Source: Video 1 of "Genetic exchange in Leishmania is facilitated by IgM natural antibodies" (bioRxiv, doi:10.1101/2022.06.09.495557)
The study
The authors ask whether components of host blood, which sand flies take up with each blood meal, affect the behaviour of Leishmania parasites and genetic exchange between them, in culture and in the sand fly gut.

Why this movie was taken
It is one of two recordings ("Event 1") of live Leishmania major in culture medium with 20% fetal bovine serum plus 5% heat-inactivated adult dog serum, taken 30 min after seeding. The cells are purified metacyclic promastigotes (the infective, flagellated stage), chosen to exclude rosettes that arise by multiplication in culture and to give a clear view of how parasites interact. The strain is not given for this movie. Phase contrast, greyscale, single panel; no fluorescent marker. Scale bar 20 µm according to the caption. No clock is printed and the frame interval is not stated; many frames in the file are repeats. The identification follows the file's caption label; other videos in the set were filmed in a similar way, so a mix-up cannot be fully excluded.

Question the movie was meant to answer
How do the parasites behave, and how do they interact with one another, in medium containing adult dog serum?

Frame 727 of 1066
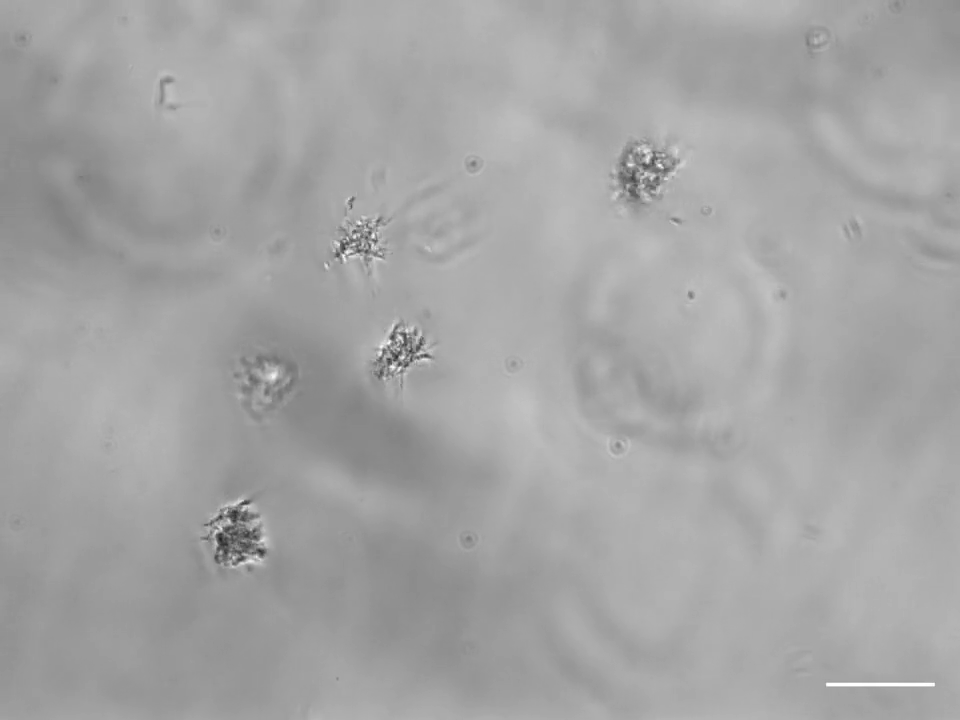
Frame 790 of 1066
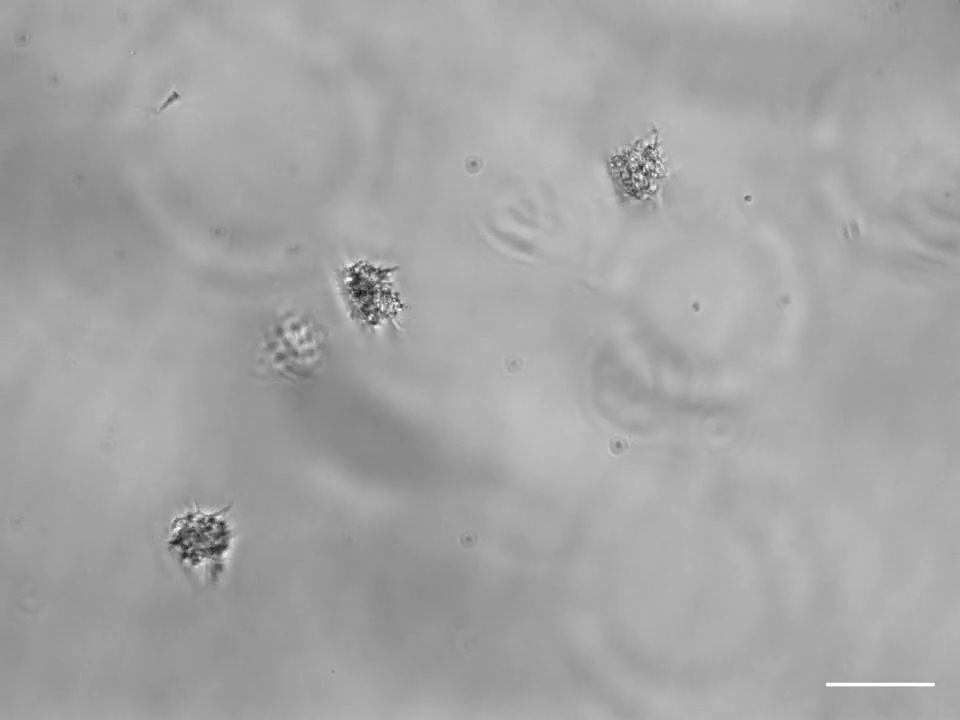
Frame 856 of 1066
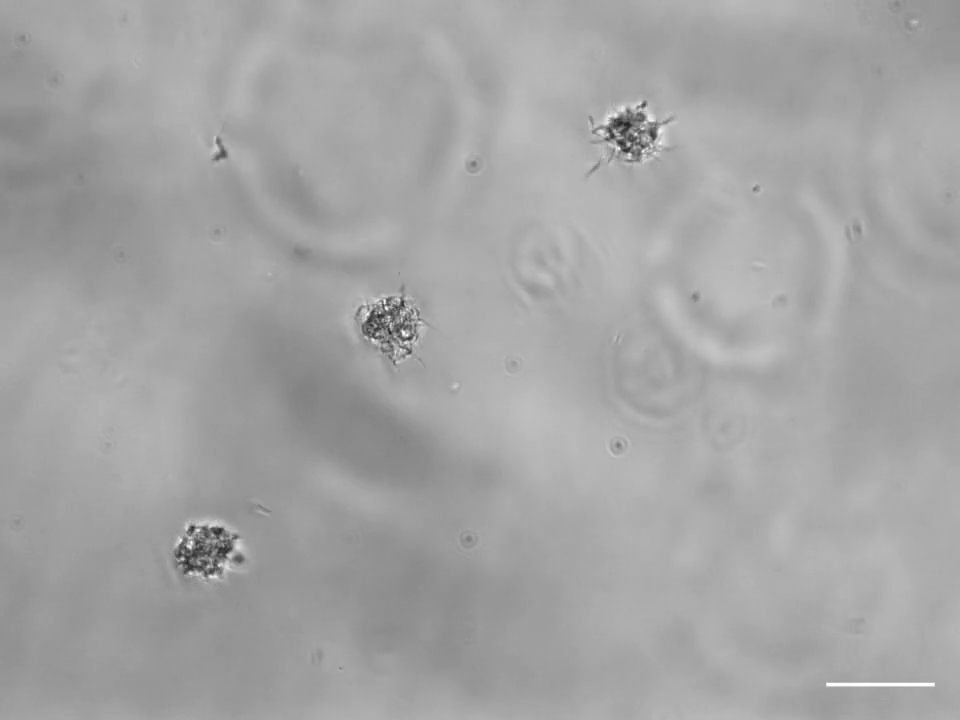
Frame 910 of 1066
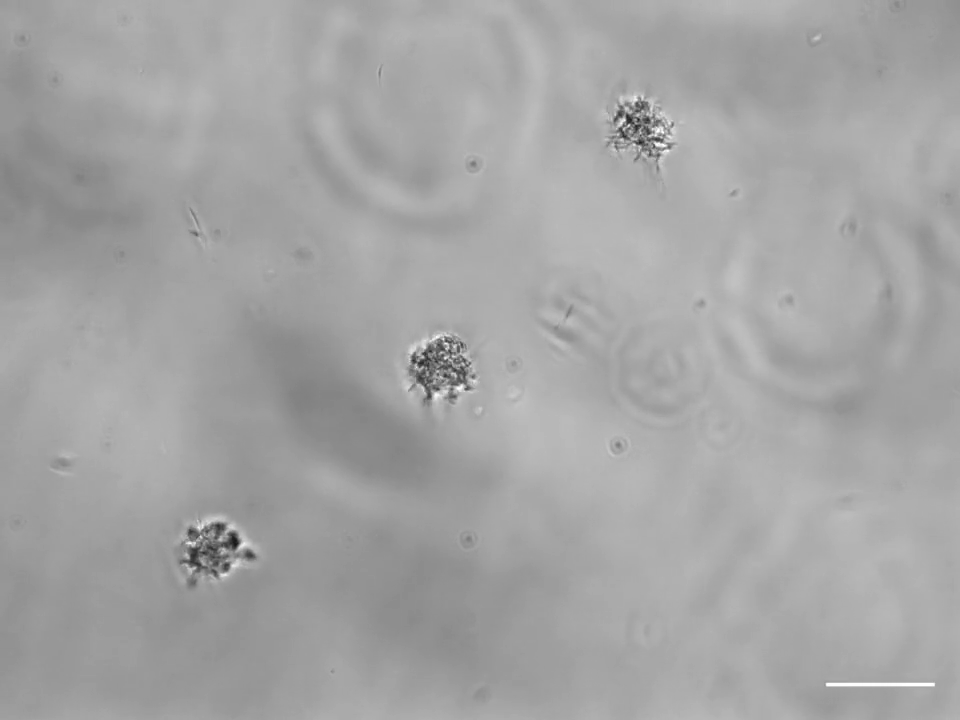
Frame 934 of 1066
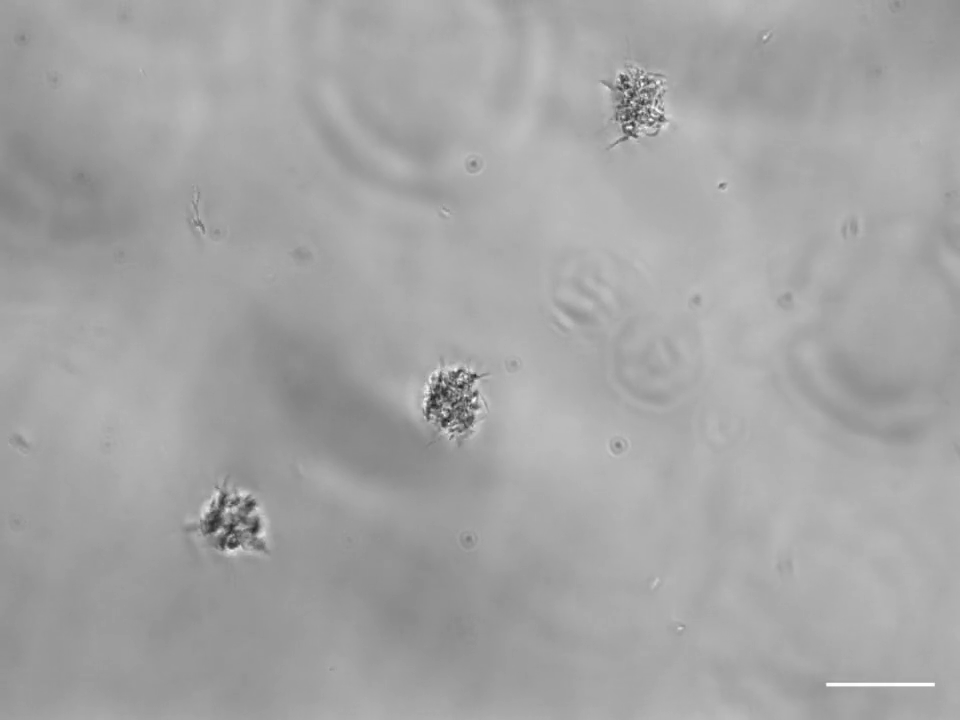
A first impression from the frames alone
Thin strands bridge two clusters before their packed bodies touch. In the second clear merger and in the probable third, fine strands, probably flagella or cells held by their flagella, span the gap first, and the gap then closes within a few file frames. Simple agglutination needs only collision of cell bodies. If flagella make the first bond, and especially if they then pull, capture range would be set by flagellar length and beating. The strands are visible, but whether they are flagella and whether they pull is inference.

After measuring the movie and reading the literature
Strands link parasite clumps before two mergers
In 2 of 3 clump mergers in this recording of Leishmania in dog serum, thin parasite strands crossed the gap before the clump bodies touched, but only 1 of those 2 then closed faster than clumps normally move, so pulling by the strands is not shown.

The force claim lacks its decisive tests: labelled flagella, paralysed cells and a clock are all absent. The test that could be run, closing speed, split one to one.

Leishmania promastigotes in adult dog serum gather into clumps, and clumps join. In 2 of 3 mergers in this movie, strands crossed open medium before the bodies met. In merger 2 a faint thread leads down at 737, several strands span the gap at 741-743, and bodies touch at 745-747. In merger 3 one tapered strand spans about 809-819, before contact at 821-823. In merger 1 none is resolved. That order is what is seen.

Merger 2 then closed unusually fast: 24.1 px in the step 737-739 and 50.6 px over 737-745, against largest decreases of 14.2 and 30.6 px among unmerged pairs. Both bodies moved inward, and two other clumps moved normally. A mask-free centroid shrinks the key step to 17.4 px, still above 14.2.

Other measurements go against pulling. Merger 3 closed within the baseline range, then held at 55-59 px for eight file frames with its strand visible. Merger 1, with no strand resolved, also closed fast, though its masks had joined. Protrusions longer than 15 px occur in 3-22% of sampled frames, depending on the clump, without mergers. A strand therefore neither predicts a merger nor is shown to be needed for rapid closure.

Video 3 has three approaches; two stalled and then closed within a few frames, one lingered close by. No strand could be resolved, and those closures do not stand outside that movie's noisy baseline. Video 6, without adult serum, showed no clumps in sampled frames, and its cells carry flagella of fitting length. The scale is uncertain: one 107-px bar is captioned 20 um here and 50 um there.

I conclude that rim parasites probably made first contact in these two mergers. Whether adhesion, beating or zippering then closed the gap is untested.

The source reports clump fusion and shows filaments across a gap in fixed L. tropica clumps; the passages and figures I examined do not describe strand-first contact in live mergers. Six title-and-abstract searches (one call each, five in all) found no such description. What remains new is a small, live ordering of events: a new case of a known kind.

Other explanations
1) Passive adhesion and zippering of serum-bridged surfaces, with strands as ordinary sticky rim parts. FOR: IgM on parasite surfaces (Fig 2c); a fast merger with no strand seen (merger 1); merger 3 held without shortening. AGAINST: nothing measured here. About 0.4 for the merger-2 speed-up.
2) Coincident movement by beating cells, strands incidental. FOR: clusters move continually and protrusions are common. AGAINST: the merger-2 step exceeds the baseline extremes and both bodies go inward. About 0.2.
3) Flow, stage motion or skipped time. AGAINST: other clusters moved normally. Below 0.03.
4) Projection of strands at another depth. Merger 2 looks in focus throughout; merger 3's newcomer is out of focus. About 0.05 and 0.2.
5) Segmentation bias. FOR: the mask-free step shrinks from 24.1 to 17.4 px and the upper cluster changes shape. AGAINST: it remains above 14.2. About 0.15 for most of the jump.

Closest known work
Nearest opened: 10.1101/2022.06.09.495557 (the source; passages, Figs 1-2, Supplementary Figs 2 and 6). Same: clump fusion, and filaments crossing a gap in static SEM. Left as new, in what I read: the live order of strand then body contact in 2 of 3 mergers.
PMC10630298 (opened, keyword passages): Leishmania mating genes; HAP2-2 throughout the cell including the flagellum; not about clump merging.
Not opened, search openings only: PMC8794473, PMC4154677 (hybridization or mating), PMC4263474 (lectin agglutination, proteome), PMC6367635 (direct agglutination test), PMC6737910 (flagellar beating). Flagella-centred rosettes and agglutination are familiar to me from memory; not tested.

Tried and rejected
Flow or time skip at 737-739: other clusters did not jump. Identical frames: none among kept odd frames; even frames unavailable. Newcomer sharpness in merger 3 as proof of pulling into the plane: roughly flat to 819, 54.1 at 821, 39.4 at 823, no clean rise. Video 3 as support for snapping: its baseline, first lost to a script error and then run, does not single those closures out. Strand presence as a predictor of merger: protrusions too common. Strands in Video 3 with raised contrast: not resolved. Shared-camera check by spot correlation: weak, not used.

